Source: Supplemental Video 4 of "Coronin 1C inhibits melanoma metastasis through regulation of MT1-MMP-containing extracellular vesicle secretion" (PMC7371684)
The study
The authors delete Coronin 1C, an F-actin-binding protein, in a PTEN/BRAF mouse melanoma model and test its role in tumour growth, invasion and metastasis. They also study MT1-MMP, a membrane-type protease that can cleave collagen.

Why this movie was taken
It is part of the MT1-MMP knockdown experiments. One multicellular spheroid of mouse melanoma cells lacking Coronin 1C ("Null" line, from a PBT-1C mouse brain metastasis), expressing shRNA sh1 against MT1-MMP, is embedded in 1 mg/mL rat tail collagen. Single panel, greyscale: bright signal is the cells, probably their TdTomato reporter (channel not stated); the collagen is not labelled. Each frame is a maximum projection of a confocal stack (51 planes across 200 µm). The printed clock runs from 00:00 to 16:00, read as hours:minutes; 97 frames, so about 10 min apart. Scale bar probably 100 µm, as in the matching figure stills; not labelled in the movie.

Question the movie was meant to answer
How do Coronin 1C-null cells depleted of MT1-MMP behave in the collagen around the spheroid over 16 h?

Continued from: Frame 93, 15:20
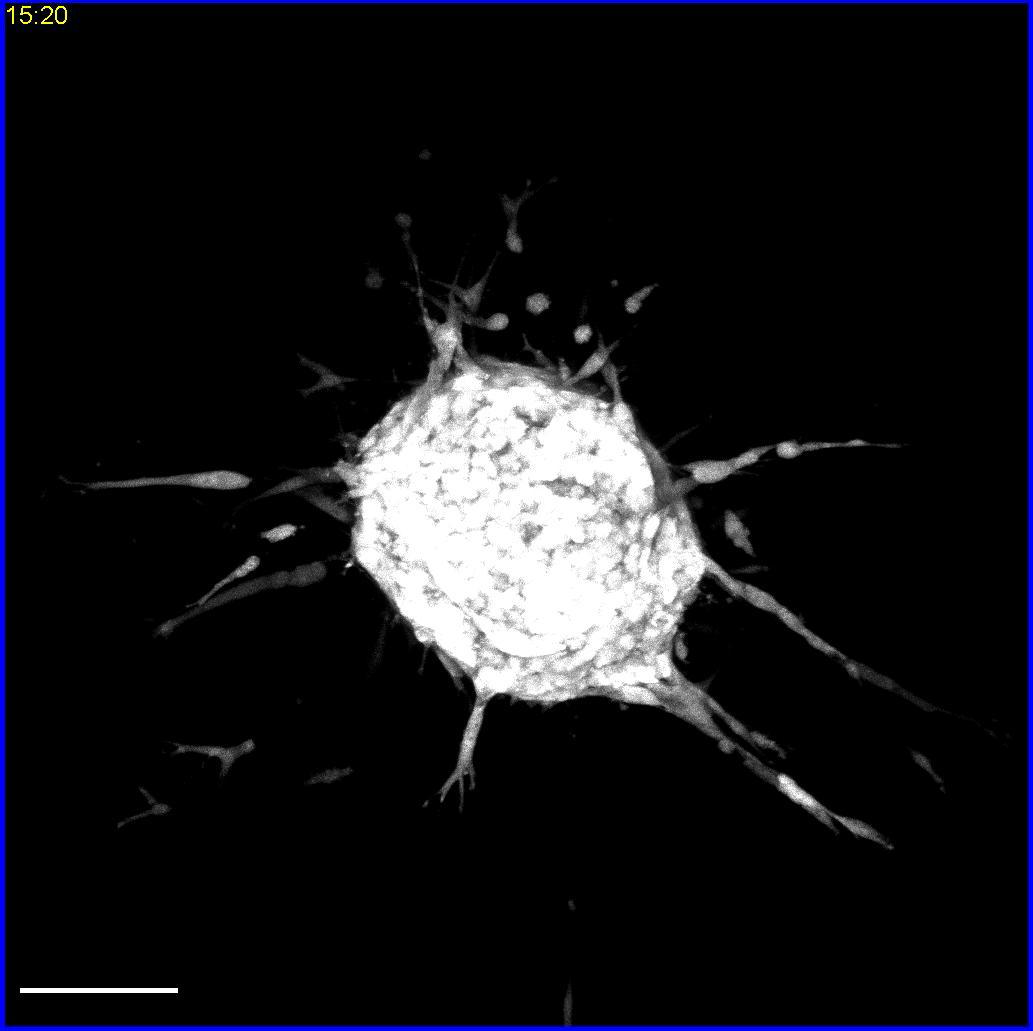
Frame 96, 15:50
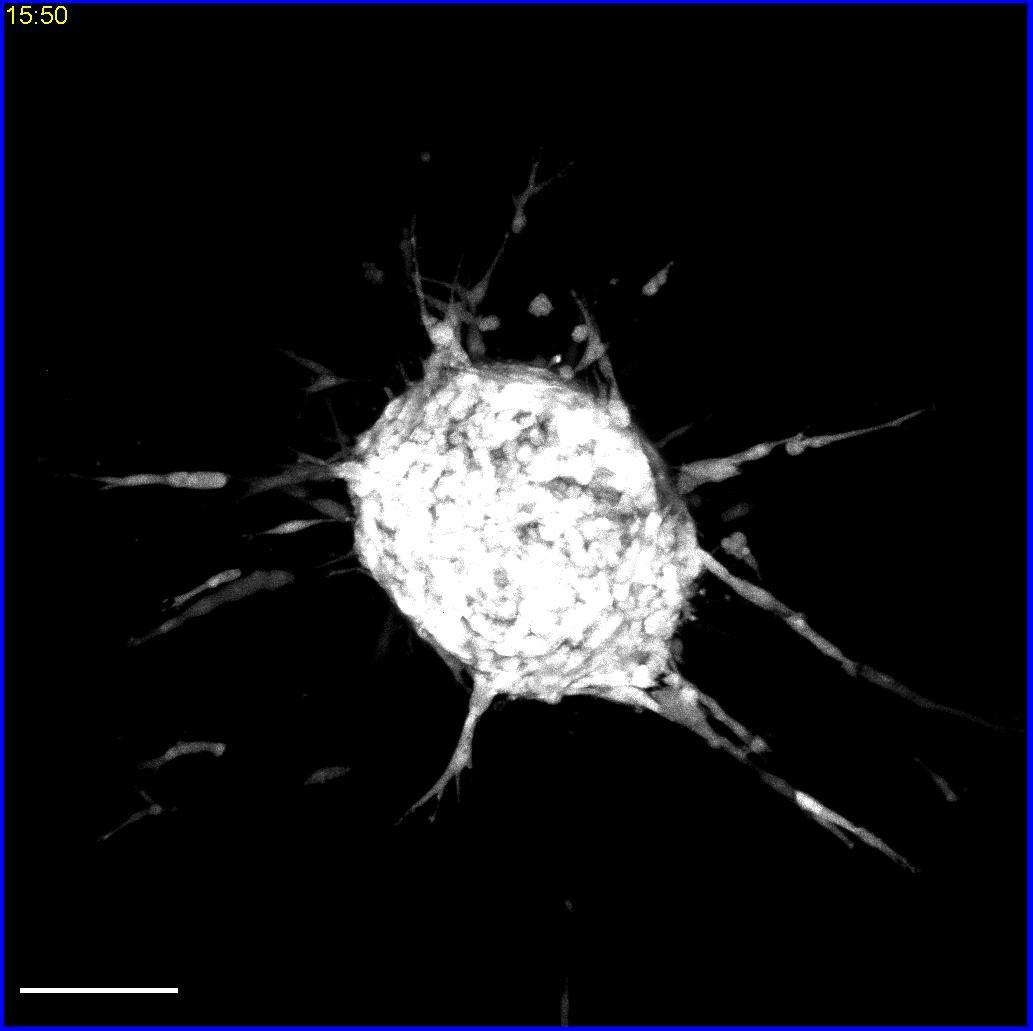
The melanoma cells are still converting grip into outward travel, though not every front holds. On the branched flank, the bulbed cell that had just cleared the spheroid pulls its rear about 20 µm outward. Its tip gains about 25 µm by 15:40 but drops back 10-15 µm by 15:50, so its body moves while its newest grip fails. The large invader also shortens: its rear advances about 15 µm while its tip pulls back roughly 15 µm, probably contraction as front adhesions fail. The compact body left by the divided file becomes a spindle reaching back toward the spheroid, which argues against my shed-fragment option.

On the opposite flank, the leader's tip gains about 20-25 µm. Its bright follower moves only about 13 µm but extends a new front alongside the leader's rear, still along one track. The longest strand there reaches the edge of the field by 15:40. A lower-flank strand lengthens about 25 µm, and a detached cell beyond it loses its side branch as it advances.

At the top pole, a follower's thin process reaches its leader's rear, and the furthest escapee falls back further along the process that met it. Beside another flank, an elongated cell becomes lobed, probably by blebbing; division or fragmentation is possible. The spheroid's diameter holds.

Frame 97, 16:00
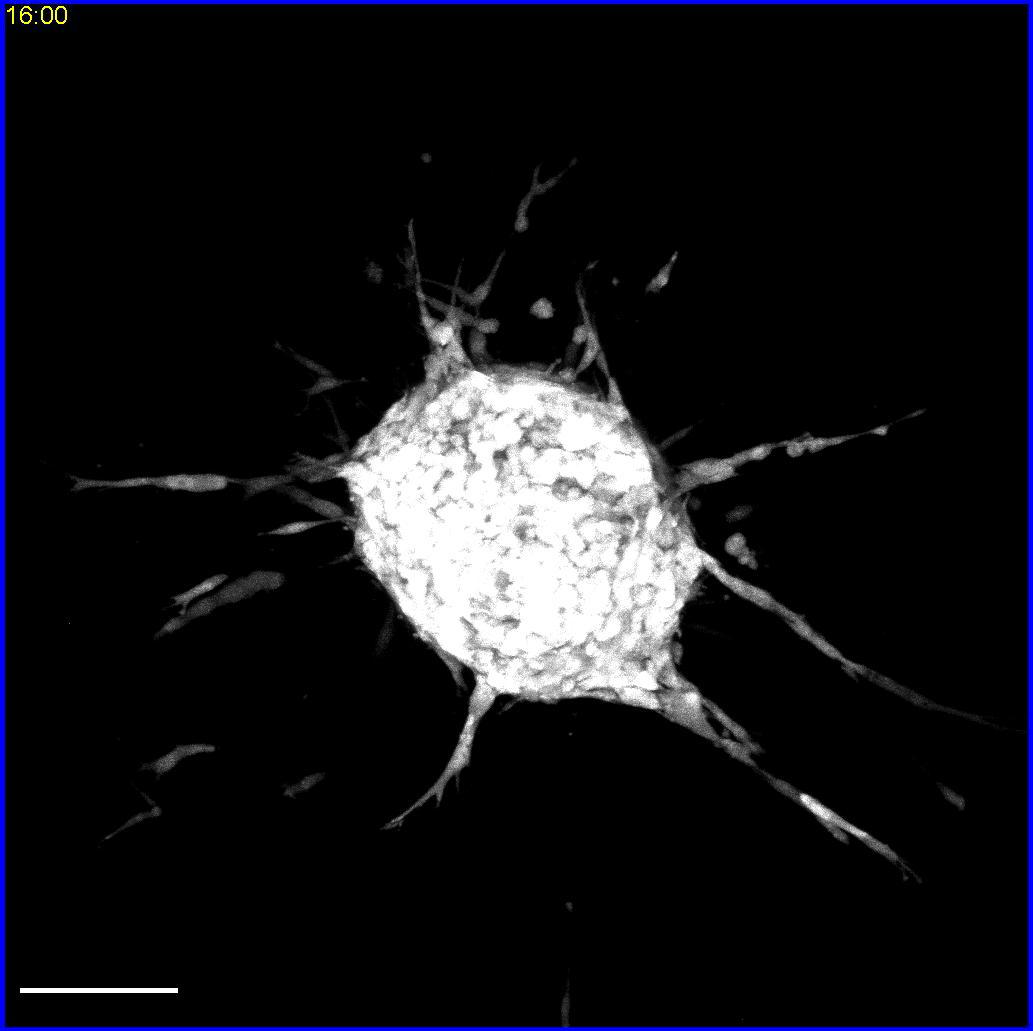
The melanoma cells end the 16 h as they have behaved for hours, gripping and releasing the collagen one front at a time. On the branched flank the lead cell's tip gains about 15 µm while its body barely moves, so protrusion again precedes nuclear transport. Below it, the bulbed detached cell pulls its front back a further 10-15 µm, probably as adhesions fail under contraction. The bottom strand gains about 10 µm as its side branch shrinks, fitting traction concentrated on one branch. At the top pole, the follower's process withdraws from its leader's rear, so that contact was brief. The lobed cell loses its tapered process but keeps several lobes, which fits blebbing, though fragmentation remains possible.

The spheroid's diameter still holds. Coronin 1C-null cells with MT1-MMP knocked down can therefore invade singly and in files, but without a control or a measure of residual protease, this movie alone cannot show whether knockdown slowed them.

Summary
A melanoma cell leaves the spheroid by pushing an actin-rich process into the collagen, probably gripping fibrils through integrins, then pulling its body after it with actomyosin. At 00:00 the spheroid was compact and smooth, with a few spikes and several rounded bodies outside it. One cell already reaching about 70 µm out broke free by 02:20, and its tip reached the edge of the field by about 08:10. Between 04:30 and 06:30 some rounded outside cells polarised, usually extending a process before the body moved.

From about 08:30, bodies followed processes out at a few sites. Between 10:10 and 11:50 strands tore free, files separated and crossing cells slid apart. The area of cells outside the margin stayed nearly flat for 5 h, then rose about eightfold over the whole movie, most of it after 10:00. At 16:00 the longest attached strand reached about 230 µm from the margin, at the edge of the field. Not all travel was outward: fronts that lost their hold retracted, and two escapees turned round and moved back toward the spheroid. The main mass stayed about 205-210 µm across.

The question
Coronin 1C-null cells expressing sh1 against MT1-MMP still invade collagen, first as single cells and later also in files, while the spheroid itself does not spread. Compare 00:00 with 06:30 (few, mostly single invaders), 11:50 (separated files) and 14:20-16:00 (many invaders and long strands).

The paper's other movies suggest that knockdown limits how many cells leave. At about 16 h, cells cover 18% of a 50 µm shell just outside this spheroid and 21% with a second shRNA (sh2), against about 80% around the Null spheroid without knockdown, whose dense radial outgrowth was already advanced by 8 h. This is one spheroid per condition, the Null one started about 1.7 times wider (taking each bar as 100 µm), and no non-targeting shRNA movie is available, so it is strong but not matched evidence. Nothing here shows knockdown efficiency or collagen cleavage. Residual MT1-MMP, other proteases or passage through existing pores remain possible; in breast cancer and fibrosarcoma work, MMP inhibition slowed invasion in small-pore collagen but not in large-pore collagen (PMC6015082). Projection also hides movement in depth.

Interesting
1. New processes repeatedly rise from the margin to the rear of a cell already outside: on one flank by 08:10-09:10, on the lower flank by 07:30-08:20, and near the top at 09:50, where a body then followed. The flank pair had left the margin by 07:50, and the new process began about 15 µm from the old exit. Leaders may leave aligned or widened collagen, or followers may sense the leader's tail. The pattern is clear, its cause uncertain. Collagen reflection imaging, a cleaved-collagen antibody and a broad MMP inhibitor would separate alignment from digestion.

2. The smooth margin becomes angular, with points at strand bases by 14:20-16:00, while the diameter holds. Strands may pull locally against surface tension and cell-cell adhesion. I am moderately confident; bodies crowding at exits could look similar. Laser-cutting a strand should make its point recoil if it carries tension, and beads in the gel would map the pull.

3. Grip is often not kept. The large rounded cell built a 50-60 µm process by 06:30, then lost it by 07:30. One detached cell on the branched flank reversed from about 12:10 and moved roughly 50 µm back to near the margin by 14:20, and the furthest top-pole escapee did the same from 14:10. Weak grip, a trapped nucleus or attraction to the spheroid could cause this. The events are clear, the mechanism a guess. Nuclear and adhesion reporters, in gels of different pore size, would distinguish them.

